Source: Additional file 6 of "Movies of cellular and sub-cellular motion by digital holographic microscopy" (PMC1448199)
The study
The authors record off-axis digital holograms of living microbes and cells with a pulsed 532 nm laser and a CCD camera. From each hologram they calculate amplitude and phase images by computer, choosing the focal plane afterwards.

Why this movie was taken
It is the amplitude version of a higher-magnification series on one living paramecium; the same series also has hologram, wrapped-phase and unwrapped-phase movies. The paramecium was slowed with a drop of the thickening agent methylcellulose to keep it in the field of view. There is no stain or fluorescent marker: grey level is the calculated light amplitude, not phase or thickness. Coherent laser light adds speckle noise to amplitude images. Single panel, image area 80 × 80 µm (about 0.18 µm per pixel if the full frame is shown). Laser and camera were triggered at 20 Hz, but the real time between movie frames is not stated. No clock or scale bar is seen in the frames supplied.

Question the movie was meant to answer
What structure and motion in a living, slowed paramecium can be seen in reconstructed amplitude images?

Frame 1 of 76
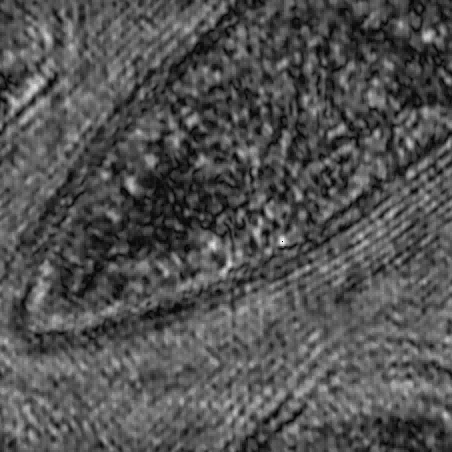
A paramecium is a single ciliate cell that swims by beating thousands of cilia anchored in a stiff but flexible cortex, the pellicle. Beneath it lie the trichocysts, and inside, the streaming endoplasm carries food vacuoles around the macronucleus while contractile vacuoles expel excess water. In other work, the ciliary beat is known to be set by membrane potential: calcium entry reverses the stroke and makes the cell back up. Here methylcellulose loads the cilia with viscous drag, so a cell that would normally cross this field in a fraction of a second should stay long enough to reveal its internal motion.

Only part of the cell fits in the 80 µm field: one tapering, rounded end and the widening body behind it. The smooth, continuous outline suggests an intact pellicle. The cytoplasm scatters light strongly, giving a much coarser, more contrasty grain than the medium, as expected of a cell packed with vacuoles, granules and crystals, though laser speckle prevents naming individual grains. The darker interior region could be a dense inclusion or the macronucleus, but amplitude alone cannot decide. Cilia are not resolved; the parallel lines flanking the body are probably diffraction fringes. Neither swimming direction nor which end is anterior can be judged yet.

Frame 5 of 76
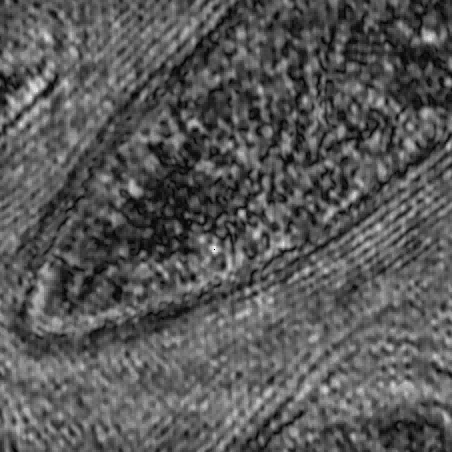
The paramecium is holding its place while its interior flickers around fixed bodies. Its rounded end and both flanks shift together by only about 0.4 µm, so the cell makes little headway, as expected if methylcellulose drag is blunting the ciliary thrust, although whether the cilia are beating cannot be seen.

Inside the wider body, part of the fine grain changes, but each recorded image is shown twice, so this interval holds only two real steps and most of the pattern is retained. The dark region and a bright inclusion nearer the tip persist. Probably small granules and vesicles jostle in the endoplasm around larger bodies, with laser noise contributing, since the medium flickers too. In other work, *P. bursaria* endoplasm circulates in a constant direction (PMC2131778); no directed streaming shows here.

The phase version of the same holograms shows something the amplitude hides: a round region about 11 µm across, beside the dark region, that delays light less than the cytoplasm, as a watery vacuole would. Its size holds over this interval. The dotted bright point's apparent jump probably marks a display overflow, not a travelling organelle.

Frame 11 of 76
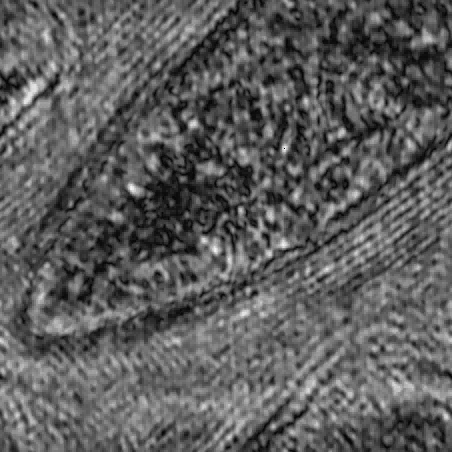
The paramecium remains parked, but one of its vacuoles is probably starting to empty. In the phase version of the same holograms, the round, weakly delaying region beside the dark region shrinks steadily from about 11 to 9 µm across over this interval, and its centre loses over a third of its contrast with the later cytoplasm. Watery fluid leaving and denser cytoplasm moving in would do this, so a contractile vacuole expelling its load is the likeliest reading, although a vacuole moving out of the light path is possible. The amplitude image gives this body no clear outline.

Elsewhere the cell is a mixture of steady bodies and restless fine material. The rounded end, both flanks, the dark region and the bright inclusion near the tip hold position. A swimming paramecium normally turns about its long axis, which would carry inclusions across the body, so rolling is unlikely, although slight rocking remains possible.

In the wider part of the cell, small grains flicker around a few lasting streaks without a shared direction, probably because vesicles and granules jostle, with speckle adding to the change. No food vacuole circulates visibly.

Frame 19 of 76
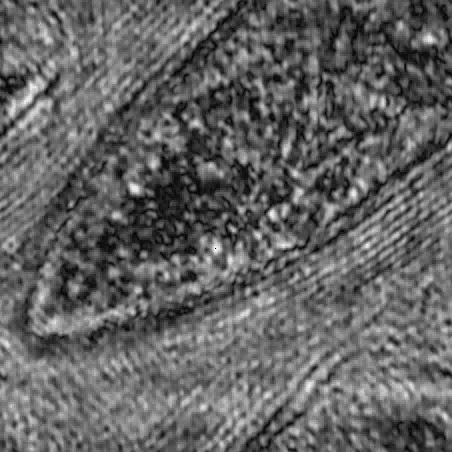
The paramecium stays parked while its vacuole probably completes its emptying. In the phase version of the same holograms, the round, weakly delaying region beside the dark region contracts smoothly from about 9 µm to under 5 µm, where its centre almost matches the cytoplasm that replaces it. The steady shrinkage towards one site, while the rest of the cell hardly changes, fits a contractile vacuole discharging. If each new image is one 20 Hz pulse, this interval lasts about 0.2 s. No pore or membrane is seen, so the identification stays inferred.

The rounded end, the flanks, the dark region and the bright inclusion near the tip all hold their relative positions, so neither swimming nor a steady roll is visible.

In the wider body, a short bright streak near the lower flank has become a longer, more continuous band that persists, with breaks, while the grain around it changes. This could be cytoplasmic material or vacuole edges coming into line, or only a small change in depth or interference. The band does not advance along the cell, so it is not evidence of cyclosis. Small granules are probably still jostling between slower bodies, with speckle adding to the flicker.

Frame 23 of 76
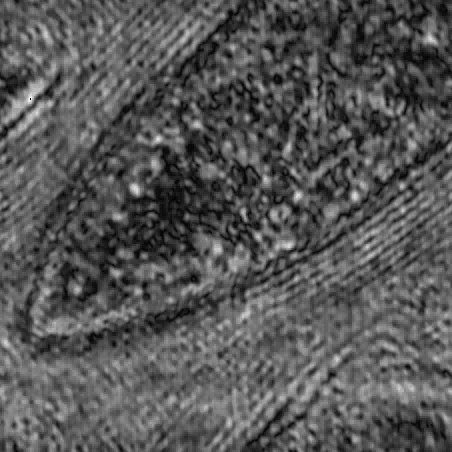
The paramecium is still parked, and its inner endoplasm keeps flickering around fixed bodies. The dark region, the inclusion near the tip and both flanks move together by only about 0.2 µm, so no net swimming, roll or cyclosis shows.

The band near the lower flank breaks up and then returns in the same place and orientation, alongside two other lasting streaks. That favours a fairly stationary structure seen through a changing layer of small granules over material newly lining up, although a slight change in depth could do the same. Beside it, a pair of bright grains gives way to a small ring with a dark centre. A vesicle is possible, but diffraction around a single granule also makes rings, and one appearance does not show a vacuole forming.

The dotted point now lies in the medium outside the cell, which confirms that it is a display overflow and not an organelle. In the phase version, the site of the vacuole that shrank stays level with the surrounding cytoplasm, so no refilling has begun.

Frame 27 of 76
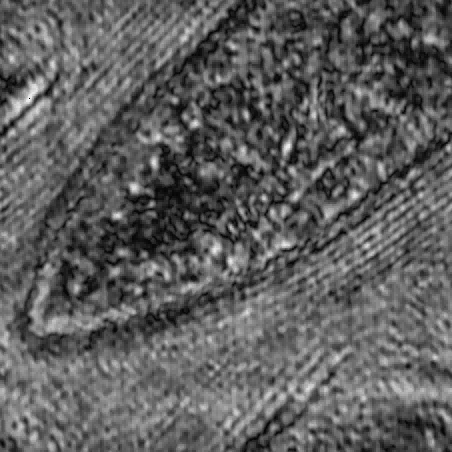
The paramecium is still parked, and its endoplasm changes most in the wider body while the narrower end stays calmer. Near the tip, several bright inclusions and the dark region keep their places, whereas more of the fine grain farther back is altered, though much of it survives. Granules there may be freer to move, but the thicker body also puts more scatterers in the light path, so a similar jostle would alter the pattern more.

The small ring with a dark centre has already dissolved into separate grains, which favours passing interference over a lasting vesicle. The band near the lower flank persists and now reaches a neighbouring bright grain, again without advancing, which supports a stationary structure. A short streak beside it fades and then returns brighter in the same spot, probably as moving material or a slight depth change alters its contrast.

The rim inside the tip looks more continuous, perhaps the cortical layer, though refocusing could do this. No directed streaming or vacuole emptying is visible in this interval.

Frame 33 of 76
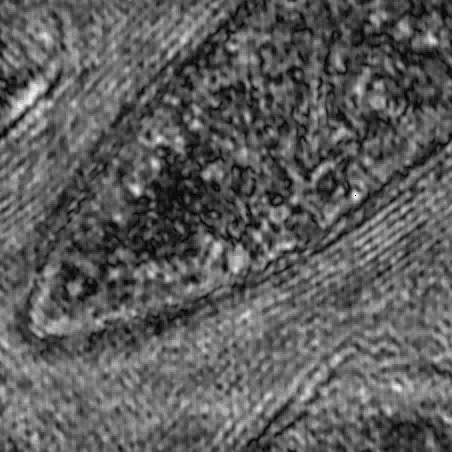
The paramecium remains parked, and its wider body still mixes steady structures with flickering cytoplasm. A bright grain close to the lower flank and a small dark-bordered patch beside it, roughly 4 µm across, keep their places while part of the surrounding grain changes. This patch could be a vacuole or a dense inclusion, but speckle can produce similar outlines.

The neighbouring band loses its straight course and now resembles a short arc meeting another strand. My reading of it as one stationary structure was therefore too firm: its position recurs, but its form does not. A nearby short streak vanishes, returns in the same place and fades again. Probably a held structure comes in and out of contrast as granules jostle past it or its depth shifts slightly.

The rim inside the tip has become patchier along the lower side, and the upper flank less crisp, while the whole outline moves about 0.35 µm sideways, towards the lower flank. That fits a slight rocking of the cell, or altered interference, better than cortical remodelling. No directed streaming is seen.

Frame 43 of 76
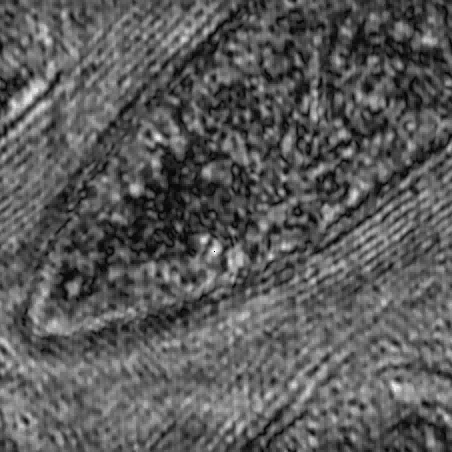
The paramecium remains parked, and its endoplasm keeps reworking fine detail around the same landmarks. The dark region, the inclusion near the tip and the bright grain by the lower flank hold their places, so there is still no sign of swimming, rolling or bulk cyclosis.

The band beside that grain fades to fragments, briefly returns as a longer, gently curved line, then breaks again without travelling. A short streak deeper in the body flashes bright, vanishes and returns faintly in the same spot. Such reversals fit small granules or slight depth shifts altering the contrast of held material better than structures being built and dismantled. The dark-bordered patch stays put but its interior becomes mottled, which weakens the case for a simple vacuole; it shows no filling or emptying.

The rim inside the tip is continuous again along the lower side, supporting altered interference or slight rocking over cortical remodelling. One long-lived streak follows the image grid rather than the cell axis, so it may be a reconstruction artefact.

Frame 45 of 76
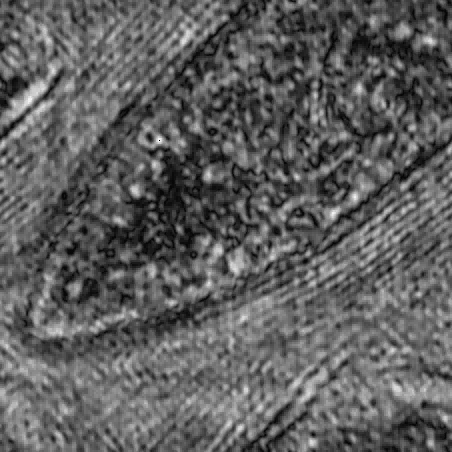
The paramecium is still parked, and in a single recorded step its endoplasm alters some of its fine grain while its larger bodies keep their arrangement. The whole visible end moves sideways by about 0.4 µm, towards the lower flank, with the dark region, the inclusion near the tip and the paired bright grains along that flank moving along. This is a small rock or drift rather than swimming or cyclosis. Most of the interior pattern is retained, and the medium changes by a similar fraction, so laser noise must explain part of the flicker.

Inside the lower flank, the fragmented band has rejoined into a smooth line about 10 µm long in its usual place. Such quick recovery supports a held structure whose contrast varies, perhaps as granules jostle past or its depth shifts slightly. Nearer the flank, a dome-shaped dark outline about 5 µm wide appears where there were only broken dark segments, and a larger dark arc forms deeper in the body. Either could edge a vacuole, but thin dark lines also arise where scattered light cancels, so neither shows a vacuole forming. The dark-bordered patch remains mottled and does not visibly fill or empty.

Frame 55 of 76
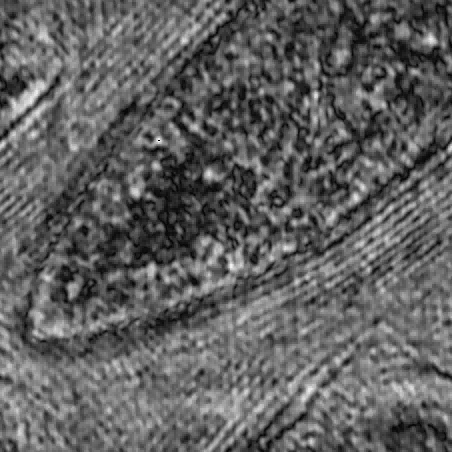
The paramecium stays parked, and its endoplasm has dissolved the outlines that looked most like vacuoles. The inclusion near the tip and the paired grains along the lower flank hold position, so swimming, rolling and bulk cyclosis remain absent.

The dome-shaped outline shrinks to irregular fragments and then a small ring, while the larger dark arc loses its curve, ending as a diagonal line. Neither change is a steady contraction, which favours cancelling scattered light over vacuole membranes or a contractile vacuole emptying. The neighbouring smooth band recurs through most of this interval, then breaks up again, and the mottled patch beside it loses much of its border.

Deeper in the wider body, a bright grain appears partway through, persists, and gains a dark border on its sides and lower edge. It could be a granule or vesicle coming into focus, but its arrival cannot be traced along a path, so transport is not shown.

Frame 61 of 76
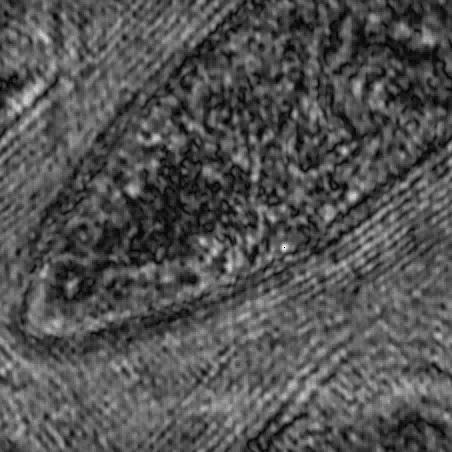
The paramecium stays almost parked, but the visible end makes one abrupt sideways jump. Late in this interval, between two successive recorded images, the tip, dark region and inclusion all step back together by about 0.5 µm, away from the lower flank and against the earlier slow creep. The cell may have rocked in the viscous medium, but the whole image dims and the pattern in the medium jumps too, so a gap in recording or a disturbance of the optics could contribute. The parts keep their relative places, so swimming, rolling and bulk cyclosis are still not seen.

In the wider body, the mottled, dark-outlined patch beside the dark region and the nearby small ring survive the first part of the interval, then dissolve at that jump without contracting steadily. This gives no support for a vacuole emptying. The deeper grain I described as persistent loses its border almost at once and leaves an elongated streak, so its case as a discrete granule or vesicle is weaker. A new streak lengthens in place, but it runs along the image grid and may not be a cell structure.

The rim inside the tip becomes smoother and the upper flank sharper with the same jump, which favours slight cell motion or altered imaging over cortical remodelling.

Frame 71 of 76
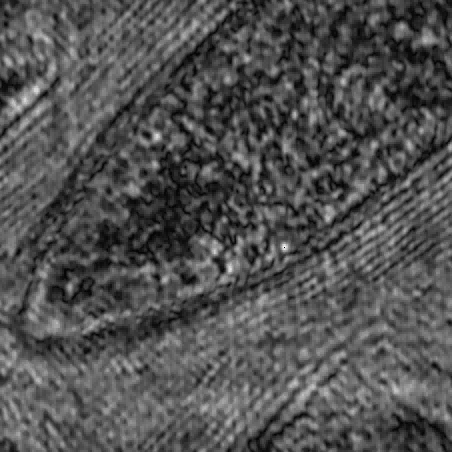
The paramecium remains parked, and its endoplasm keeps flickering locally without carrying its contents anywhere. The flanks, the dark region and the inclusion near the tip hold position, so swimming, steady rolling and bulk cyclosis are still not seen.

In the wider body, a grain brightens, fades and brightens again in the same spot, and a thin line parallel to the lower flank appears only briefly. Such reversals favour small granules or slight depth shifts changing the interference over material being transported. Rounded, pale arcs a few micrometres across also surface deeper in the body, but their outline is not steady enough to identify a vacuole, and nothing fills or empties.

Even the paired grains along the lower flank, which I treated as landmarks, are not constant: one dims by the end while its neighbour persists. Near the upper flank, by contrast, a bright grain keeps a dark-centred ring about 4 µm across beside it. The ring was already there before this interval and stays through it, its centre darkening over the last few images. It is the steadiest ring so far, so a held body such as a small vacuole or vesicle is more likely than passing speckle, although its nature is not shown.

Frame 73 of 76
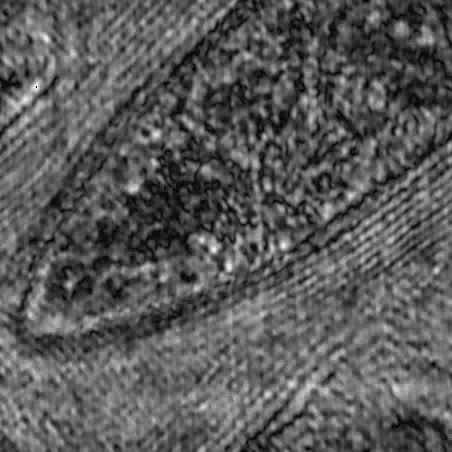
The paramecium stays parked, and in a single recorded step its endoplasm alters some fine detail while most of the pattern survives. The pellicle outline, the dark region and the inclusion near the tip move together by only about 0.4 µm, away from the lower flank. That is a small rock or drift, with nothing to show swimming, rolling or bulk cyclosis.

In the wider body, the broad pale arc breaks up, while a small oval of bright grains beside it keeps its place. Nearer the lower flank, dark fragments around a bright grain close into a ring about 3 µm across. A vesicle or dense granule is possible, but the ring neither travels nor contracts, and other rings in this part of the cell proved short-lived. Probably granules are jostling or shifting slightly in depth, changing how their scattered light combines.

The bright grain near the upper flank keeps its dark-centred ring, further favouring a held body over passing speckle without identifying it. A streak in mid-body looks longer and more continuous, but it follows the image grid, so it is weak evidence for a cell structure.

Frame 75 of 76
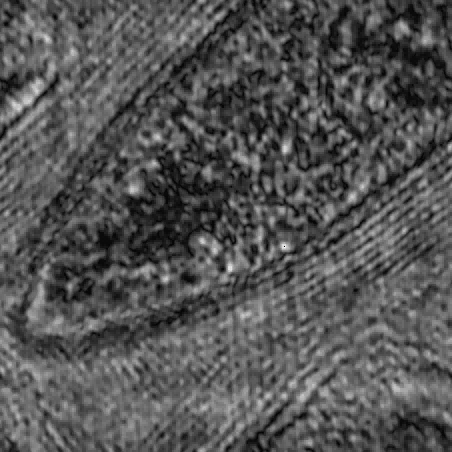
The paramecium stays parked to almost the end of the movie. In this single recorded step its outline, dark region and the inclusion near the tip rock back together by about 0.25 µm, and the endoplasm alters some fine detail while keeping most of its pattern. There is no visible swimming, rolling or bulk cyclosis.

In the wider body, the ring near the lower flank opens into a hooked fragment without shrinking evenly, so it behaves like the earlier short-lived outlines rather than a vacuole emptying. A compact grain brightens in mid-body with no traceable path to that spot, probably as a granule shifts in depth or scattered light adds up there. The small oval of grains farther back keeps its place, making it a better candidate for a held body, though not an identified one.

The ring near the upper flank is paler, but its dark centre and neighbouring grain are still there, so it remains the best candidate for a small held vesicle or vacuole. The grid-aligned streak breaks up, leaving little support for a cell structure there.

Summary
A paramecium swims with cilia anchored in a firm pellicle, which encloses a mobile endoplasm holding granules, vacuoles and nuclei. Methylcellulose opposes the cilia with drag, and here the cell stays parked from frame 1 to frame 75. Its rounded end creeps sideways, towards the lower flank, by about 1.2 µm up to frame 57, then steps back about 0.5 µm between frames 59 and 61. Each recorded image is shown twice, so the 76 frames hold 38 different images. If every 20 Hz pulse were used, they span about 1.9 s, but the real interval is not stated.

The dark region and the bright inclusion near the tip persist throughout. Fine grain in the wider body flickers at every step (43–45, 73–75), yet most of the pattern survives each step. Granules are probably jostling locally, with speckle adding to the change. A band inside the lower flank recurs from frame 19 to 55 without advancing. Vacuole-like amplitude outlines at frames 45 and 73 break up without steady contraction, but a dark-centred ring near the upper flank lasts to the end. The clearest event is nearly hidden in amplitude: in the phase version of the same holograms, a round, weakly delaying region shrinks from about 11 µm to under 5 µm between frames 5 and 19, probably a contractile vacuole emptying. No refilling follows. Swimming, steady rolling and bulk cyclosis are not seen.

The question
The movie answers the question partly. For structure, the amplitude images clearly show the tapering outline of an apparently intact cell, a strongly scattering cytoplasm, a persistent dark region and a few lasting inclusions (frames 1, 19, 43, 61, 75). They do not resolve cilia or identify the macronucleus, vacuoles or trichocysts. For motion, they show a nearly stationary cell with local flicker. Patches of the interior stay within about 0.4 µm of the cell's own movement over 18 frames, so streaming faster than about 1 µm/s would have shown if images were taken at 20 Hz. The medium flickers as well, so some of the change is speckle, slight rocking or changes in depth. Amplitude alone also misses the vacuole that the phase images reveal.

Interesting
First, a contractile vacuole probably emptied early on. The region is round, delays light less than the cytoplasm as water would, and shrinks steadily over about seven recorded images, or roughly 0.35 s at 20 Hz. In other work, pressed *P. bursaria* stop streaming while the contractile vacuole keeps working (PMC2131778), so a still cell can still pump water. Confidence is moderate, because neither a pore nor a second cycle is seen and the vacuole could have moved out of the light path. A longer phase recording over several cycles would test it.

Second, the wider body changes more per step than the medium, whereas the tip and dark region change no more than it does. This could mean that granules move more freely there while large organelles are anchored, or only that the thicker body holds more scatterers. Confidence in the cause is low. Measuring speckle decorrelation in live, ATP-depleted and fixed cells would separate active motion from noise.

Third, some small bodies are held in place. A bright grain in a dark pocket near the tip persists from frame 19 to 75, and a ring about 4 µm across near the upper flank lasts through frames 19–75. They could be a crystal or granule in a vacuole and a small vesicle, or steady interference. Confidence in their identity is low. Refocusing through depth and polarised light for crystals would help.

